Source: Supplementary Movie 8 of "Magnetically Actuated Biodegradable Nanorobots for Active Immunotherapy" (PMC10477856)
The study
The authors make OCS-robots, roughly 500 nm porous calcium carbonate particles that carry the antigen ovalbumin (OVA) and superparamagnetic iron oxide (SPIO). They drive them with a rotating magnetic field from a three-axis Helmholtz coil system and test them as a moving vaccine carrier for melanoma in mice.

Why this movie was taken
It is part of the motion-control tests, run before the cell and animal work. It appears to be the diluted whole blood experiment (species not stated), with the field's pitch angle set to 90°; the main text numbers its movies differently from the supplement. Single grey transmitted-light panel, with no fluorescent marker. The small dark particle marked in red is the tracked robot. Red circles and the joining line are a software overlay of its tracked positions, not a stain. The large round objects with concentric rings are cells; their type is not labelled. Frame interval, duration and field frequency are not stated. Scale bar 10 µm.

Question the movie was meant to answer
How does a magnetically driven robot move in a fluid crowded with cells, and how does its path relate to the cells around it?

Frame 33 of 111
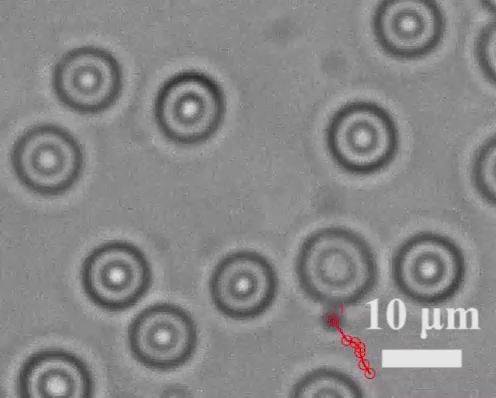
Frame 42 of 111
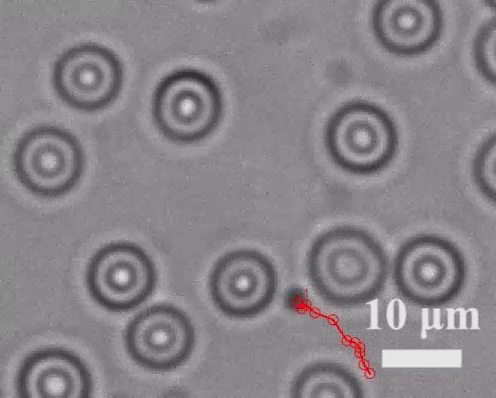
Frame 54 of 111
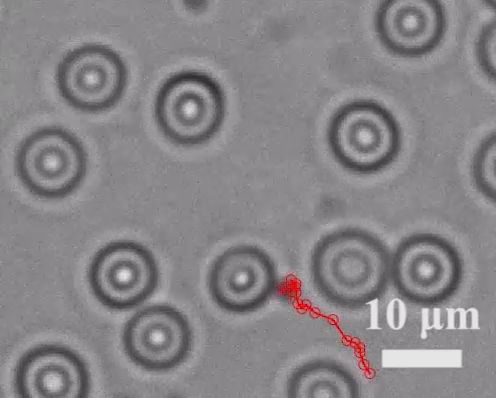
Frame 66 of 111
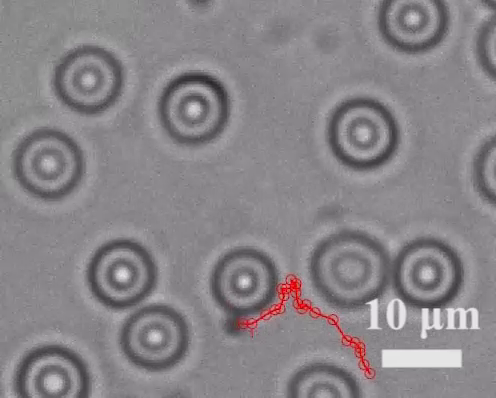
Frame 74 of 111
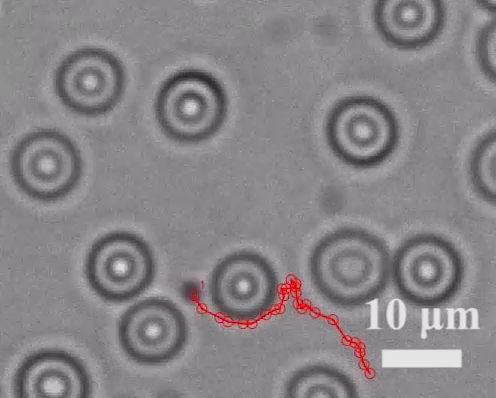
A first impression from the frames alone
The reversal in the gap looks like a handover from rolling on one cell to rolling on the facing cell, with no change of spin. SEEN: the robot moves up into the gap when it is about equally far from both rims, with the wide cell on its right. It then shifts toward the smaller cell on its left, dwells, and moves back down along that cell's rim. INFERENCE: a particle spinning clockwise about the viewing axis would roll up a wall on its right and down a wall on its left, so swapping walls reverses its travel without a field change. The near-halt would be the position where the two tractions cancel. Notes 3-4 gave drag, poor grip or steering for the stall; this offers a specific mechanism using the same spin sense inferred from the cell movements. Robot rotation is not resolved, and the wide cell's rim is still about 2.5 µm away, so coupling would be through fluid.

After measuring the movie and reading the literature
Spinning robot stirs each cell one way
A magnetic particle rises a few micrometres between two cells, loses headway and backs down along the second one, and all five cells it passes closely shift clockwise about it, as if it kept one direction of spin throughout; whether that spin caused the turn-back was not tested.

What makes the turn-back happen is untested: there is no field record and the particle's spin is not resolved. What follows is one reversal in one movie.

A magnetically driven carrier particle climbs into a gap between two blood cells, loses headway, and retreats along the opposite cell. The reader proposed a wheel that keeps spinning clockwise and swaps walls.

The motion is real. The dark particle itself, not only its overlay, makes it. It rises 3.0 µm in frames 41-47, gains 1.35 µm net in 47-51, and descends 2.4 µm in 51-57. Its distances to the two rims go from 2.6 and 3.0 µm to 3.8 and 1.1 µm. It never stands still. Robot positions were read by eye.

The cells support one lasting spin sense. All five passed closely shift clockwise about the particle: 1.36, 1.43, 6.46, 2.93 and 1.24 µm, beyond every null window, with two cell trackers and with jittered robot positions. One of them lies on the particle's other side and is still carried the matching way. For the wide, small and third cells this is opposite to the particle's own travel, which pushing would not give. In Movie 7 a free cell travels clockwise around a spinning robot. Heading away from cells is alike before and after, 126° and 124°.

Several measurements cut against the full story. Within the gap, recoil is at noise level for the wide cell and marginal for the small one, so cancelling tractions are not shown. The particle passes the fourth cell counter-clockwise, so it does not circle every cell one way. In a second two-cell passage there is no turn-back. A similar slow stretch beside the third cell has no close cell on the right. Floor rolling balanced against one side wall is simpler, but inferred.

Operator steering is the main rival: frequency and phase were changed during manipulation. Wobble is lesser: open-field backtracks reach 1-2 µm, against 2.15 µm here. Passive deflection predicts an upward slide, and the particle goes down (geometry).

The paper plots the kink in Figure 3H and calls the behaviour intelligent bypass, without discussing reversal or recoil in the passages read. Reversal of a roller under constant rotation by confinement is known (PMC9586970), as is orbiting from spin near walls (PMC5765130). What remains is a plausible new case among free cells. Repeating it with reversed spin, or a field log, would decide.

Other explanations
1. Operator steering, with or without the same spin (about 30%). For: motion was manipulated by changing frequency and phase; the paper calls the bypass intelligent. Against: steering alone does not make cells slip backwards, and it is not needed for the matching headings. It cannot be excluded at frames 47-57.

2. Wobble or wandering (about 10%). For: Movie 7's blob departs about 1-1.9 µm from its mark; Movie 2 backtracks are 1.2-2.0 µm. Against: an ordered 3.0 µm rise and 3.5 µm fall (frames 47-57) that continues smoothly round S.

3. Passive deflection off S under a fixed drive (about 5%). Against: at bearing 341-346° on S a 125° drive should slide the robot up over S (geometry, inference); it goes down.

4. Overlay or tracking artefact (under 2%). The dark blob itself moves; cell motions agree between two trackers.

Remainder (about 3%): other, such as local flow.

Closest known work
PMC9586970 (opened, passages), nearest: microrollers near several walls; confinement cuts propulsion and in narrow tubes net locomotion reverses at 100 Hz, oscillating as wall effects differ between centre and side. Same: wall-dependent reversal without changing the drive. Differs: rigid tube, no free cells.
PMC5765130 (opened, passages): rotating helix orbits the channel centre line through wall asymmetry. Same: spin plus side wall gives sideways force. Differs: helix in a tube.
PMC8020797 (opened, passages): rollers on cell-like topography slow or stop; confinement can reverse force. Differs: floor bumps.
PMC4725760 (not opened, search opening only): microwheels rolling on surfaces.
LEFT AS NEW: free cells displaced the same rotational way by one passing roller (5 of 5), and one turn-back between two free cells. Ten title/abstract queries found neither.

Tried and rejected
Two automatic robot trackers locked on the scale bar. Vertex detection from persistent red pixels was too noisy. Recoil restricted to the gap frames: inconclusive for W, marginal for S. Reading spin from the Movie 7 blob failed: 57% of steps clockwise. 'Circles each cell clockwise', in my first draft, was withdrawn after the LL measurement. Real speeds not claimed: playback timing unknown.

